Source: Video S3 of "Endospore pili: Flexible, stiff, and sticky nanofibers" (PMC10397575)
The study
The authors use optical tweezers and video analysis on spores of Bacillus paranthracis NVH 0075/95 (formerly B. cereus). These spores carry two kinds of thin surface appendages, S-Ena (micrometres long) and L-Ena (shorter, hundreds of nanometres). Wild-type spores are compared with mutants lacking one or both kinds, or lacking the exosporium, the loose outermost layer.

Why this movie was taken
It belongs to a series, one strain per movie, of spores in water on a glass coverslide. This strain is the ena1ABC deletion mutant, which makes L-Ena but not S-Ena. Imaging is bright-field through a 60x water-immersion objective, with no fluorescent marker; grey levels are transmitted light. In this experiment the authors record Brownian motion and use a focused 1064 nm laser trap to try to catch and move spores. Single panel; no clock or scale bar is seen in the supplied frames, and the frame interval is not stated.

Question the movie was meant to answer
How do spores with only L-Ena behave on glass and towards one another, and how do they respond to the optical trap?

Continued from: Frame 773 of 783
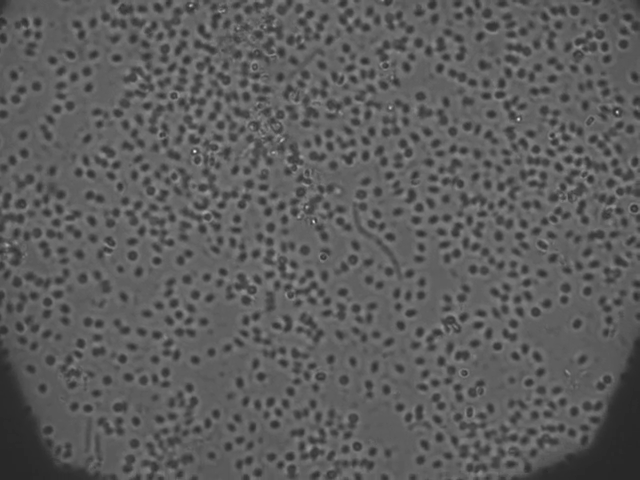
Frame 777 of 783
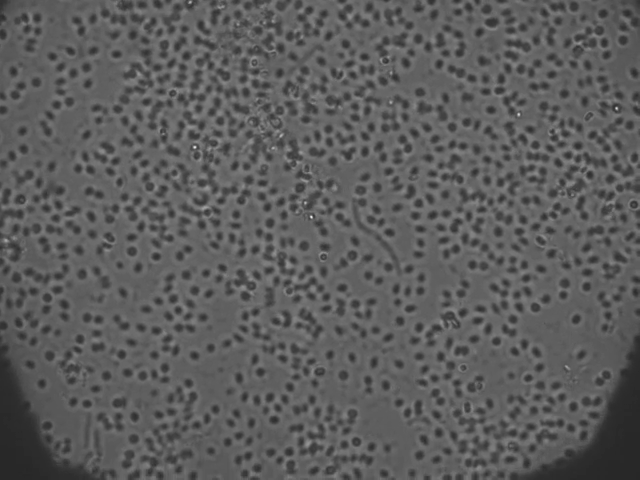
The trap continues to hold the ringed spore below the cluster. The surface layer, including the filament and the dark spores on either side of it, advances by about another half spore length, while this spore stays at the same optical position and keeps its compact, dark-centred ring. Since the two-ring moment, its hold has lasted through roughly two spore lengths of transport. The same optical position held a spore during the much faster sweep near the start, so chance slipping is a poor explanation.

The cluster's bright points travel with the layer and the neighbouring spores pass undisturbed, so this spore is not visibly tethered by L-Ena to its former partners or to the glass. Most other spores keep formation, which still cannot separate attachment from simple resting.

In the sparse area beyond the filament's upper end, one bright point dims while moving with its neighbours, probably from a small tilt or height change.

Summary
Endospores cannot swim, so they move only by Brownian motion, flow, transport or an applied force. These mutant spores lack S-Ena, leaving L-Ena (unresolved here) and the exosporium as likely contacts.

At the start, hundreds lie in a crowded layer near the glass. Nearly all keep their positions to within a tenth of a spore length (frames 1–41), while about one in six of the crowded middle, but one in forty of the flanks, flickers as it wobbles. From frame 43 the stage carries the layer, first in a fast sweep and later through slow glides, turns and reversals. Most spores keep their neighbours.

The laser focus stays at one point near the middle of the view. In frames 45–69 a ringed spore stands there while the whole layer streaks past. Later, spores arriving at that point repeatedly turn ringed or bright, stay for about one to three spore lengths of transport, and are released or replaced (for example frames 209–229, 413–431, 597–611, 617–625, 657–679 and 741–751). Over frames 113–777 spore appearance changes several times more there than in the layer around it. The last hold lasts from about frame 763 to the end.

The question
Partly. The trap can catch some of these spores. One is held through a fast sweep (frames 45–69), and several more are held briefly; some then rejoin the layer. Spores with only L-Ena are therefore not all fixed to glass. Most keep formation and pass the focus without being removed, which fits L-Ena or exosporium attachment, but also settling, crowding and short exposure to the beam. Held spores do not visibly tow neighbours, and small groups persist without growing into large clumps, so any spore-to-spore links are weak, short or uncommon. Other work describes L-Ena as a close-range aggregation fibre, yet found glass adhesion similar in wild-type and appendage-free spores and lowest without an exosporium [PMC12628813], so L-Ena cannot be credited with the contacts here. Brownian displacement over a known time cannot be given because the frame interval is not stated, and video compression may hide the smallest jitter.

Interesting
1. Some spores switch reversibly between pale, ringed and bright forms without leaving their neighbours, even far from the focus (frames 607–631, 757). They may pivot on a flexible contact, perhaps a few L-Ena. Wobbling is fairly certain; its cause is not. Tracking tilt with a stationary stage and the laser off, in strains with and without L-Ena or exosporium, would test this.

2. Hold on the surface seems uneven: one spore withstands a fast sweep in the trap (frames 45–69), while others are held for only a spore length or two and move on with the layer (frames 597–631). Spores may differ in how many L-Ena touch the glass, or the easily caught ones may have been stacked on others. The difference in behaviour is clear; its cause is a guess. Measuring each spore's detachment force, then counting its pili by electron microscopy, would help.

3. Grainy, blurred patches form around the focus and later disperse (frames 159–207, 541–593, 717–739). The laser probably lifts or gathers loosely stacked spores, then loses them, though some patches also travel in with the sample. Confidence is moderate. Blocking the beam while keeping the same stage path would separate these causes.

